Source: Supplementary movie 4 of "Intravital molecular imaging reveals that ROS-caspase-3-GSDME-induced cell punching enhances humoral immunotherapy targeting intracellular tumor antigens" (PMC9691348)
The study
The authors use intravital imaging in mice to study how immunization against a fluorescent protein, tfRFP, which serves as a model intracellular tumour antigen, affects melanoma cells that reach the liver. B16 mouse melanoma cells expressing tfRFP (tfRFP-B16) are injected via the spleen and carried by blood to the liver.

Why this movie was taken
It is one of several recordings following individual tumour cells soon after injection, in immunized and non-immunized mice. This one is from a non-immunized, anaesthetised mouse with its liver exposed against a coverslip. Single panel, one channel: tfRFP is magenta (excited at 561 nm); the liver tissue is not separately labelled. Spinning disk confocal, air 20×/0.75 NA objective; in the general method, z-stacks at 3 µm steps were taken every 30 or 60 s. A clock is printed in later frames (01:08:00 in the last, read as h:min:s); none is seen in the first. A white arrow marks a position; its target is not explained. Scale bar 30 µm.

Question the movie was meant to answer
What happens to tfRFP-B16 cells and their tfRFP signal in the liver of a non-immunized mouse during about the first hour after injection?

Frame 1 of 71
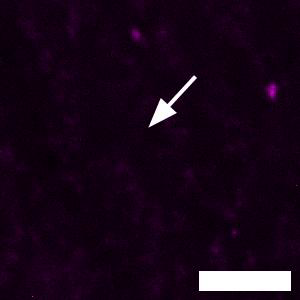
The system is a liver receiving tumour cells through its portal blood. Melanoma cells injected into the spleen drain down the splenic vein into the portal vein and then into the sinusoids, capillaries only several micrometres wide, lined by fenestrated endothelium, occupied by a network of resident Kupffer cells and patrolled by crawling iNKT cells (PMC7527534). B16 cells are typically well over 10 µm across; in another mouse study, colon carcinoma cells far wider than the roughly 6 µm sinusoids were trapped mechanically at the sinusoid entrance (PMC2364062). Flow shear, deformation and resident or recruited leukocytes can then damage arrested cells. tfRFP here is an intracellular protein: a compact, bright body would report a cell still holding its contents, while dimming or shed pieces could mean leakage, fragmentation, bleaching or drift out of focus. This mouse has no primed immunity to tfRFP, so it shows what arrest and innate handling do without it.

At this moment no whole tumour cell is evident in the field, and the arrowed site is empty, probably awaiting an arrival. The few bright spots are only about 3–6 µm across, too small for intact B16 cells; they may be tumour cell fragments, caps of cells lying mostly out of plane, or autofluorescent granules in liver cells. The faint mottling is probably hepatic autofluorescence, leaving sinusoids and immune cells unseen.

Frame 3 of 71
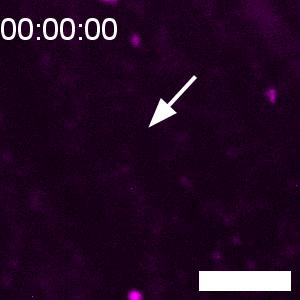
The liver is probably now receiving its first portal delivery of tfRFP-B16 cells, since the clock's zero appears together with new tfRFP signal. A compact body at the lower border is brighter than anything before. The tissue has shifted only about 2 µm, so this body should already have been in the field if it had been there earlier; it either arrived in the blood or came up into the imaged depth. The body at the opposite border is less certain, because the same shift could have carried it in. Both are cut off, so neither can be judged a whole cell or a fragment.

A diffuse glow also rises across the whole field, and more than twofold in one corner. The corner patch is perhaps from tumour cells outside the focal plane or from tfRFP released into plasma by damaged cells. The even rise elsewhere could have the same causes, but it starts exactly with the clocked recording and may only reflect a changed recording or display. The older small spots move with the tissue and do not brighten, so they seem to predate delivery, which makes liver autofluorescence likelier than tumour debris. The arrowed site remains empty.

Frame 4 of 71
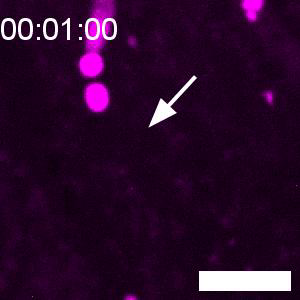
Tumour cells have now reached this field and are lodging in file: within one minute, two tfRFP-filled bodies have appeared end to end where there was nothing. They are about 8 µm and 8 × 10 µm, small for B16 cells, so they are probably cells squeezed to the width of one sinusoid or seen in partial section, though large fragments are possible. Their smooth, sharp outlines suggest they were nearly still while imaged, and the bright, even filling and dark gap between them argue against gross leakage so far. Behind them, a dimmer column of similar width may be further cells stretched, moving or out of focus, or tfRFP already released into the plasma and confined by the vessel wall. The faint body seen at this border a minute ago lies in line with the column, so it was probably the file arriving.

Another body, with a small bud, appears at the same border. The one at the lower border still moves with the tissue, suggesting arrest. The glow in the corner persists, still well above its level before delivery. The arrowed site remains empty, about 20 µm from the nearer body.

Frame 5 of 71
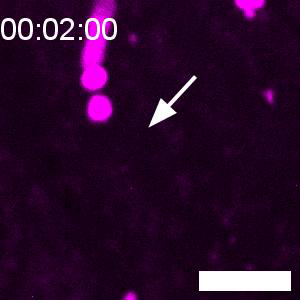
The tumour cells have not fully arrested: the file is creeping along its vessel under pressure from behind. Both leading bodies advanced about 4 µm in a minute while the neighbouring small spots moved slightly the opposite way, so tissue drift cannot explain it; "lodging" in my last note was premature. In other studies sinusoidal blood travels at tens to hundreds of micrometres per second, so this speed suggests a tight plug being pushed forward by blood pressure.

The column behind has brightened and now abuts the upper body. Its roughly 7 µm width and length beyond 20 µm fit one or more cells moulded into a cylinder by the vessel wall. The leading bodies stay bright and keep their spacing, moving as a train; they could be separate cells or large pieces pinched from a stretched cell. Leakage is not evident.

The corner glow has begun to fade, so its source was transient or is leaving the imaged depth. The body at the lower border again follows the tissue, supporting arrest, and the budded one looks wider, perhaps because more of it is in the imaged depth. The arrowed site is still empty.

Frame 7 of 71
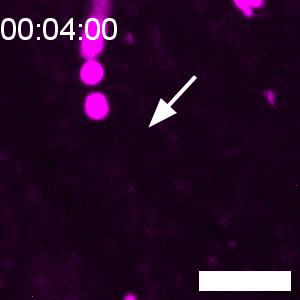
The file has stopped advancing and is loosening. Its two leading bodies held position for a minute, then slipped back, the upper by about 2 µm and the lower by 1 µm, so the gap between them widened. The neighbouring spots moved less than 1 µm in that minute, so tissue deformation explains little of the change in spacing. The push from behind has probably eased against a tight fit or adhesion downstream.

The column now narrows to a thin neck where it broadly overlapped the upper body, which has rounded to about 8 µm. This could be a cell relaxing away from its neighbour or a stretched cell pinching off a piece; no nuclear or membrane label distinguishes them. The column's upstream end has dimmed, perhaps by leaving the imaged depth, while the leading bodies keep their signal and no haze surrounds them, so leakage is still not evident.

The budded body now shows a notch beside its projection, suggesting deformation or early fragmentation, although the border cuts it off. The arrowed site remains empty.

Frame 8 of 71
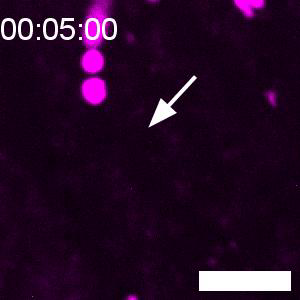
The file of tumour cells or fragments is now being driven backward, toward the column. In one minute the upper body retreats about 4 µm and the leading one about 5 µm, while nearby spots move less than 1 µm, so tissue drift is excluded and firm adhesion is unlikely. The gap between them shrinks from roughly 2.4 to 1.3 µm, so the loosening I described last time was transient. Simple recoil of the column would tend to pull its nearest neighbour back first and widen that gap; a higher pressure on the leading side fits better. Sinusoids interconnect, so a partial block can probably reverse the local pressure gradient, though no flow marker tests this.

The column's near end also recedes by about 4 µm and narrows, still faintly joined to the upper body. Both bodies keep smooth outlines and bright tfRFP, so gross leakage is not evident.

A small new body appears at the upper border, arriving or entering focus. The budded body and lower-border body hold their places, and the arrowed site is empty.

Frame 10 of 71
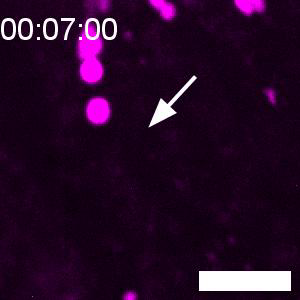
The tumour-cell file is being pushed back and forth, and its parts are not rigidly coupled. In the first minute the upper body retreats about 5 µm while the leading one stays put, widening the gap to roughly 6–7 µm; in the next both surge forward about 6–9 µm, against a small opposite drift of the tissue. This weakens my idea that a shared pressure reversal drove them as a train. Recoil of a tether to the column, or flow through a side branch, could move the upper body alone, though one-minute sampling leaves identities uncertain.

The column has become a rounded body pressed against the upper one, with only faint signal upstream. Rounding after compression, or beading of a stretched cell, would both fit. The bodies stay bright and sharply edged, so gross leakage is still not evident.

A second, two-lobed body abruptly extends in from the upper border, probably more cells or fragments arriving. The lower-border body follows the tissue, remaining apparently arrested. The arrowed site is empty.

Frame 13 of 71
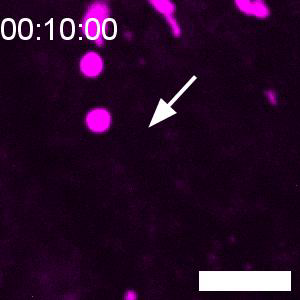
The file of tumour cells or fragments is coming apart: its two leading bodies now move in opposite directions. The front one creeps about 3 µm onward, mostly in the last two minutes, while the upper one holds still and then slips back about 2 µm as the column withdraws. Neighbouring spots barely move, so the gap roughly doubles to 9 µm. Opposite motion argues against one rigid plug, and probably reflects local pressure differences or a tether to the column.

The column repeatedly withdraws and returns, with a dim beaded strand at one point and a short tapered tip now, so the rounding I described last time was only transient. It is probably a deformable cell worked by pulsing flow, though shifts in depth could contribute.

The two-lobed body draws out a thin tongue about 5 µm within the last minute, probably stretched by flow, since active protrusion would usually be slower. Bright tfRFP and smooth, round leading bodies show no gross leakage. The lower-border body stays put, and the arrowed site remains empty.

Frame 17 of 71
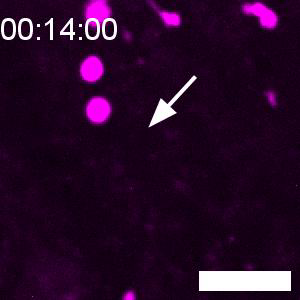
The file's two leading bodies now converge, which weakens my idea that the upper one is tethered to the column. The front one creeps about 1 µm onward for two minutes, then retreats roughly 4 µm in the next two. The upper one slips about 1.5 µm forward although the column's tip withdraws some 6 µm and becomes blunt. Neighbouring spots barely move, so local pressure on each side of a loose fit probably moves them separately.

The cell or fragment that drew out a tongue has gathered most of its visible tfRFP into a compact head, leaving a thin thread behind. Its contents probably flowed into the tongue as it squeezed along a narrow vessel; this could also be a piece pinching off. The budded body slides about 3 µm inward, exposing a bent outline about 12 µm long, so it was not firmly arrested.

No haze suggests gross leakage, but the signal looks saturated and could hide modest loss. The lower-border body stays put, and the arrowed site remains empty.

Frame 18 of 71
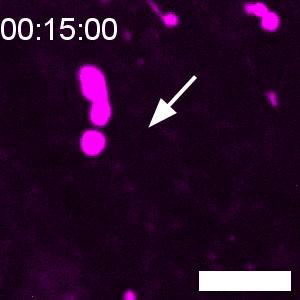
The file of tumour cells or fragments has surged forward, closing its gaps and bringing its rear end fully into the vessel segment in view. If the bodies kept their order, the front one advanced about 11 µm in a minute, the upper one about 14 µm and the column over 20 µm, while neighbouring spots stayed still. The rear catching up fastest suggests a pressure pulse from behind against resistance ahead, more than a tether. The column, now free of the upper border, appears to press against the upper body, forming a two-lobed shape about 20 µm long. This could be two bodies in contact or one pinched cell; fusion cannot be inferred.

The front body stays round and the lobes are smoothly outlined, without haze, so gross leakage is still not evident. The tongue's head has rounded up but keeps its thread, and the budded body's waist has narrowed, probably beading of stretched cytoplasm; neither has visibly separated. The lower-border body remains in place, and the arrowed site is empty.

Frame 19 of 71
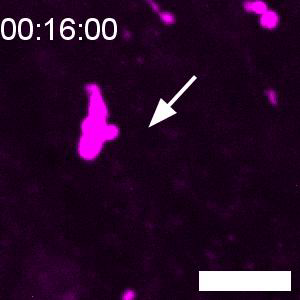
The tumour-cell file is being packed together against resistance ahead, and some of its contents now bulge sideways. In one minute the rear end advances about 6 µm while the front edge moves only 1–2 µm, so the train shortens from roughly 30 to 25 µm; neighbouring spots shift less than 1 µm. The gap ahead of the front body closes, and a rounded lobe about 5 µm wide projects toward the arrowed site, still some 10 µm short of it. Cytoplasm, or the upper body itself, is probably being forced into a side branch of the sinusoid, though a pressure-driven bleb or overlap in depth would look similar. Contact here does not show fusion.

The rear tapers to about 4–5 µm with a small hooked end, probably cytoplasm drawn forward through a narrow stretch. Outlines stay smooth and no haze appears, so gross leakage is not evident. The tongue's head slips back about 1 µm, still on its thread; the budded and lower-border bodies essentially follow the tissue.

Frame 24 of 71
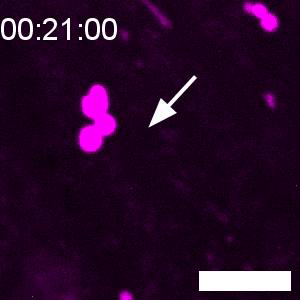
The tumour cells or fragments in the file have stopped advancing and are rounding up into a jammed cluster. In the first minute the tapered rear is drawn in by about 5 µm, leaving a faint stub that soon vanishes. The side lobe then swells to about 7 µm and becomes a middle body in a three-part zigzag. Its tip gets no closer to the arrowed site, which is still empty, so my side-branch idea weakens; staggered packing fits better. The front later slips back about 2 µm and a rounded rear tip re-extends, probably as forward pressure eases. The lobes stay bright and sharply outlined, but contact or fusion cannot be told apart.

The tongue's head shrinks over two minutes, leaving a thread that dims further. Because its neighbours stay bright, bleaching is unlikely; its contents may have drained back, broken off, leaked or left focus, though no haze appears. The budded body's waist has rethickened, so its narrowing did not lead to separation.

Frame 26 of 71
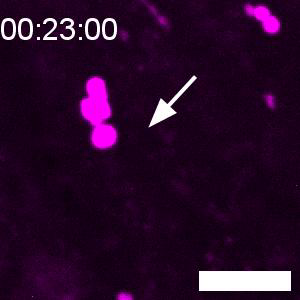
The jammed cluster is rearranging, and its middle lobe now looks like part of the upper cell or fragment rather than a separate body. In the first minute the lobe shrinks from about 7 to 4–5 µm while the rear lengthens by 2–3 µm, as if cytoplasm were flowing back through a continuous connection. The lobe is then gone, and the round front body shifts about 4 µm sideways into the vacated space, meeting the upper body at a narrow contact. This weakens my staggered-packing idea. Falling pressure from behind probably let the bulge empty, though a change in depth could contribute.

The front body moves whole and stays smooth and bright, so gross leakage is still not evident. The thread dims along its length while signal gathers in a bead near its tip, and the budded body's constrictions sharpen into a chain of three; both suggest renewed beading, without visible separation. The arrowed site remains empty.

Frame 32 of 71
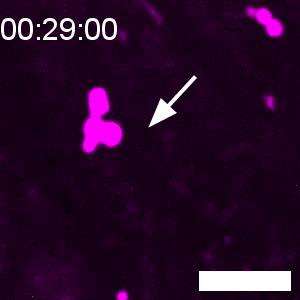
The upper tumour cell, or large fragment, is now squeezing past the round front body. After about three quiet minutes, it sends a smooth process down the side away from the arrowed site; the process advances about 2 µm in each of two minutes, then about 5 µm in the last. Meanwhile its shoulder on that side empties and its rear follows by about 3 µm, leaving a narrow waist. This supports continuous cytoplasm being redistributed through a constriction, probably by renewed pressure from behind, though active protrusion cannot be excluded.

The front body is pushed roughly 1.5–2 µm sideways but stays round, so the jam was temporary and there was room beside it, perhaps a wider segment or vessel junction. Signal remains saturated and sharply bounded, without evident gross leakage.

The thread's terminal bead has faded away, by drainage, leakage or loss of focus, with no separated piece visible. The three-part chain slides about 1.5 µm inward, still connected. The arrowed site remains empty.

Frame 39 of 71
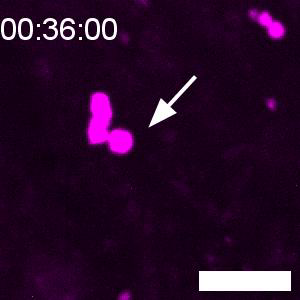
The upper tumour cell, or large fragment, has stopped forcing its way past the front body and drawn its process back. Over the first three minutes the process shortens and broadens into a rounded lobe. The lobe then narrows and its waist fills, leaving a bent column about 17 µm long with an angular end. This corrects my "squeezing past" reading: the advance was reversible, and cytoplasm has probably flowed back through a continuous connection as the load eased, with cell contractility an alternative.

The front body, still round and about 8 µm wide, instead slides some 3 µm past the tissue, fastest in the last minute. Its broad contact thins to a narrow one, so it behaves as a separate unit, although a tether cannot be excluded. It is now roughly 6 µm from the arrowed site.

Saturated, sharp-edged tfRFP gives no sign of gross leakage. The thread has almost vanished and the lower-border body dims. The chain's end bead shrinks but remains attached. A depth shift could explain some of this dimming.

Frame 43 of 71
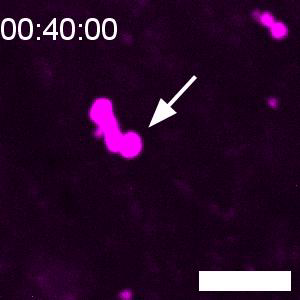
The upper tumour cell, or large fragment, is abandoning one path and pouring its contents into another, behind the front body. The two first separate, with a narrow gap of about 1 µm appearing as a small pointed process buds from the upper one on the arrowed side. Within another minute signal fills the angle and reaches the front body again. Meanwhile the old lower lobe shrinks to a corner, then to a dim nub, and the rear rounds and follows by about 2 µm, mostly in the last minute. Such an exchange strongly suggests continuous cytoplasm, probably straddling a vessel junction and pushed by renewed pressure, though active cell movement could help.

The gap supports my reading of the front body as a separate unit and weakens the tether idea. It creeps about 3 µm beyond tissue drift, at a steady pace near 1 µm a minute and still round, to about 4 µm from the arrowed site. Saturated tfRFP shows no gross leakage. The chain's end bead dims further while its larger parts move with the tissue.

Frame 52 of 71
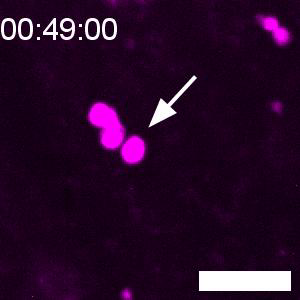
The tumour cells, or large fragments, are settling into compact bodies as the load on them apparently eases. Within about three minutes, the upper one takes back its side nub and its end withdraws about 2 µm from the front body, leaving a narrow seam between them. The seam never darkens fully and almost closes again at 47–48 min before reopening, so light contact or a thin tether remains possible. This corrects my "abandoning one path" reading: the contents did not go on into the second path, but gathered into a two-lobed body about 16 µm long. Elastic recoil under lower pressure fits, with cortical contractility an alternative. Its waist keeps varying and partly fills at the end, so the lobes are probably one deformable cell rather than a completed division into pieces.

The front body becomes slightly oval, about 8 × 9 µm, and creeps only 1–2 µm in nine minutes, so it is probably wedged or adherent. The arrow may simply be pointing to this body, rather than marking an empty site. Smooth edges and saturated tfRFP still show no gross leakage. The distant chain keeps its two main parts while its end bead fades to a trace. Dim tfRFP signal grows at the border where the file first entered, perhaps another cell arriving or rising into the imaged depth.

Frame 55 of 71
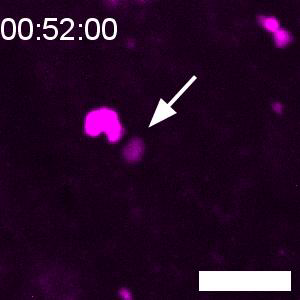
The front tumour cell, or large fragment, has probably lost its membrane barrier and is releasing its soluble tfRFP. The loss seems already under way at 51 min, when its bright outline draws in and its bright area falls by about a fifth; saturation may have hidden an earlier start. Within the next minute its signal drops out of saturation to a dim, mottled oval about 8 × 6 µm, still in the same place. The upper body only micrometres away stays saturated, so bleaching or a general focus shift is unlikely. The distant chain also stays bright, although its lower body softens slightly, so small local depth shifts do occur here. A depth change of the front body alone is therefore possible, but would more likely displace or reshape it. No halo appears, perhaps because blood diluted the protein between frames. Primed immunity to tfRFP is not needed; mechanical damage or innate attack could be responsible, but neither is visible. The arrow probably marks this event.

The upper body draws its lower lobe back about 2 µm and bends into a horseshoe, still bright. It may be recoiling or being pressed around an unlabelled obstacle, such as a host cell.

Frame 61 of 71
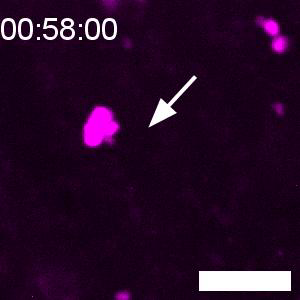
The front tumour cell, or large fragment, has now lost its remaining visible tfRFP. The dim oval loses roughly 70% of its signal between 52 and 53 min, and only about 5% of the 52 min level is left at 54. It does so without shrinking, sliding away or shedding pieces, which strengthens membrane failure over physical removal, although sinking out of the imaged depth remains possible. The loss is one continuous decline over at least three minutes, leaving little behind. A fully open membrane should let a small soluble protein escape within seconds, so limited pores are probable. Cultured macrophages dying by pyroptosis lose GFP and tdTomato within minutes of gasdermin pore formation (PMC5682879), but nothing here reports such pores. The empty shell may still be there, unseen without a membrane label.

The upper body, still saturated, fills its notch within two minutes, then extends its lower lobe by about 2–3 µm away from the lost neighbour. This weakens my idea of a fixed obstacle bending it; shifting load or cortical contractility fits better. A dim nub appears on its side in the last minute, perhaps a bleb, but it shows no gross leakage. The distant chain's lower body dims at 53–54 min and recovers by 58, probably a passing depth shift, while its waist narrows.

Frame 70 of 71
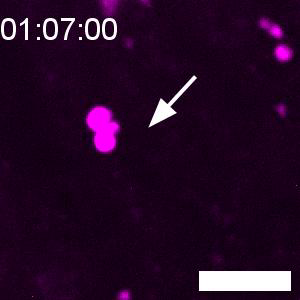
The surviving tumour cell, or large fragment, is still holding its tfRFP while beading into lobes. The dim side nub seen last time is gone within a minute, by 0:59, so it was not the start of a lasting leak. A waist then appears at 1:01 and deepens by 1:04 as the lower lobe swings about 4 µm, leaving two round lobes about 8 and 7 µm wide and a smaller side lobe, all still joined. Surface tension acting on cytoplasm constricted by the vessel probably drives this, with cortical contraction an alternative; earlier waists refilled, so it may be reversible.

The distant chain has probably shed a piece: the link to its lower body thins steadily from 0:59 to 1:01, and the gap then widens to about 2 µm while a nearby spot moves under 1 µm. An invisible tether could remain. The rest stretches, dims and beads.

The lost front body has not reappeared for some 13 minutes, which favours membrane failure or removal over a brief depth shift.

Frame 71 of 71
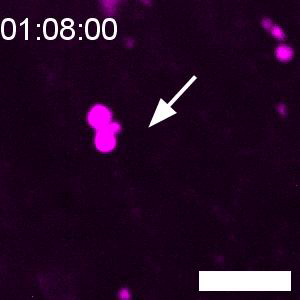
The surviving tumour cell, or large fragment, still holds its tfRFP and is being drawn out only slightly. Its upper lobe shifts about 0.8 µm away from the lower one, which stays put, so the joined body lengthens from roughly 15 to 16 µm and the side lobe stands out a little more. That fits cytoplasm still yielding under load and surface tension, but one such small step cannot show whether the lobes will separate. The signal remains saturated and sharply bounded, with no gross leakage.

In the distant chain, the nearest bead moves about 0.5 µm back toward the detached-looking piece, so separation is not progressing and an unseen tether remains possible.

The lost front body has not returned. At this site, then, one body lost its tfRFP in place after nearly an hour while its neighbour kept it: primed immunity to tfRFP is not required for such loss, but mechanical rupture, innate attack and removal from the imaged depth remain unresolved.

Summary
Portal blood carries tumour cells into liver sinusoids, where narrow walls, fluctuating pressure and probably limited adhesion hold and deform them. tfRFP reports retained cell contents; vessels, flow and host cells are unseen. At 1 min, two bodies about 8–10 µm across, whole cells in section or large fragments, had entered in file, with a column behind. They crept forward and back, sometimes independently, until a surge at 15 min packed them into a cluster by 16 min. From then to about 49 min, the upper body and column behaved as one deformable unit that repeatedly extended lobes and took them back, probably as load rose and fell, while the round front body, about 8 µm wide, was displaced as a separate unit. The front body's tfRFP was already falling at 51 min, was a dim oval in place at 52 min and was nearly gone by 54 min. The upper body stayed saturated to 68 min, still beaded into joined lobes. Elsewhere a thread faded between about 16 and 36 min, and a distant chain apparently shed a piece between 59 and 61 min.

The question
The movie answers this partly. In this non-immunized mouse, tumour cells or fragments lodged incompletely, deformed and mostly kept bright tfRFP for about an hour. One body near the arrow lost its signal within minutes: it is bright in frame 43 and through 50 min, softer at 51, dim in frame 55, and almost absent by 54 min and in frame 71, while its neighbour stays bright. That makes bleaching or a general focus shift unlikely and favours membrane failure, so primed immunity to tfRFP is not required. Removal from the imaged depth and the cause of failure remain open, and saturation could hide modest leakage. The body was smaller than the whole cells, about 12–14 µm wide, in a companion recording from non-immunized mice, so it may have been a large fragment. One field cannot give a frequency or a comparison with immunized mice.

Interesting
1. The front body's loss was one continuous decline over at least three minutes at constant position and size: once out of saturation (frame 55), it lost about 70% of its signal in one minute and most of the rest in the next. The apparent suddenness owes something to saturation. This suggests limited pores, with moderate confidence; pyroptotic macrophages lose GFP and tdTomato within minutes of pore formation (PMC5682879), but no pore or death marker is present. Faster volumetric, unsaturated imaging with a membrane label, a caspase reporter and a death dye would test it.

2. The file's bodies moved back and forth over several micrometres, at times in opposite directions (frames 5–19). Local pressure probably fluctuates around a partial block in interconnected sinusoids; liver blood flow has been described as intermittent (PMC2364062). The motion is certain; its cause is not. Labelled plasma and endothelium, with tracer beads, could map flow.

3. Stretched bodies beaded, and one chain apparently shed a piece about 6 µm wide (frame 71). Companion recordings show tfRFP-bearing pieces in both immunized and non-immunized mice. Confinement may generate fragments that phagocytes could take up as antigen. Separation is likely but a thin tether is possible; uptake is speculation. Membrane and nuclear labels, plus labelled Kupffer cells, would separate whole cells from fragments and show their fate.

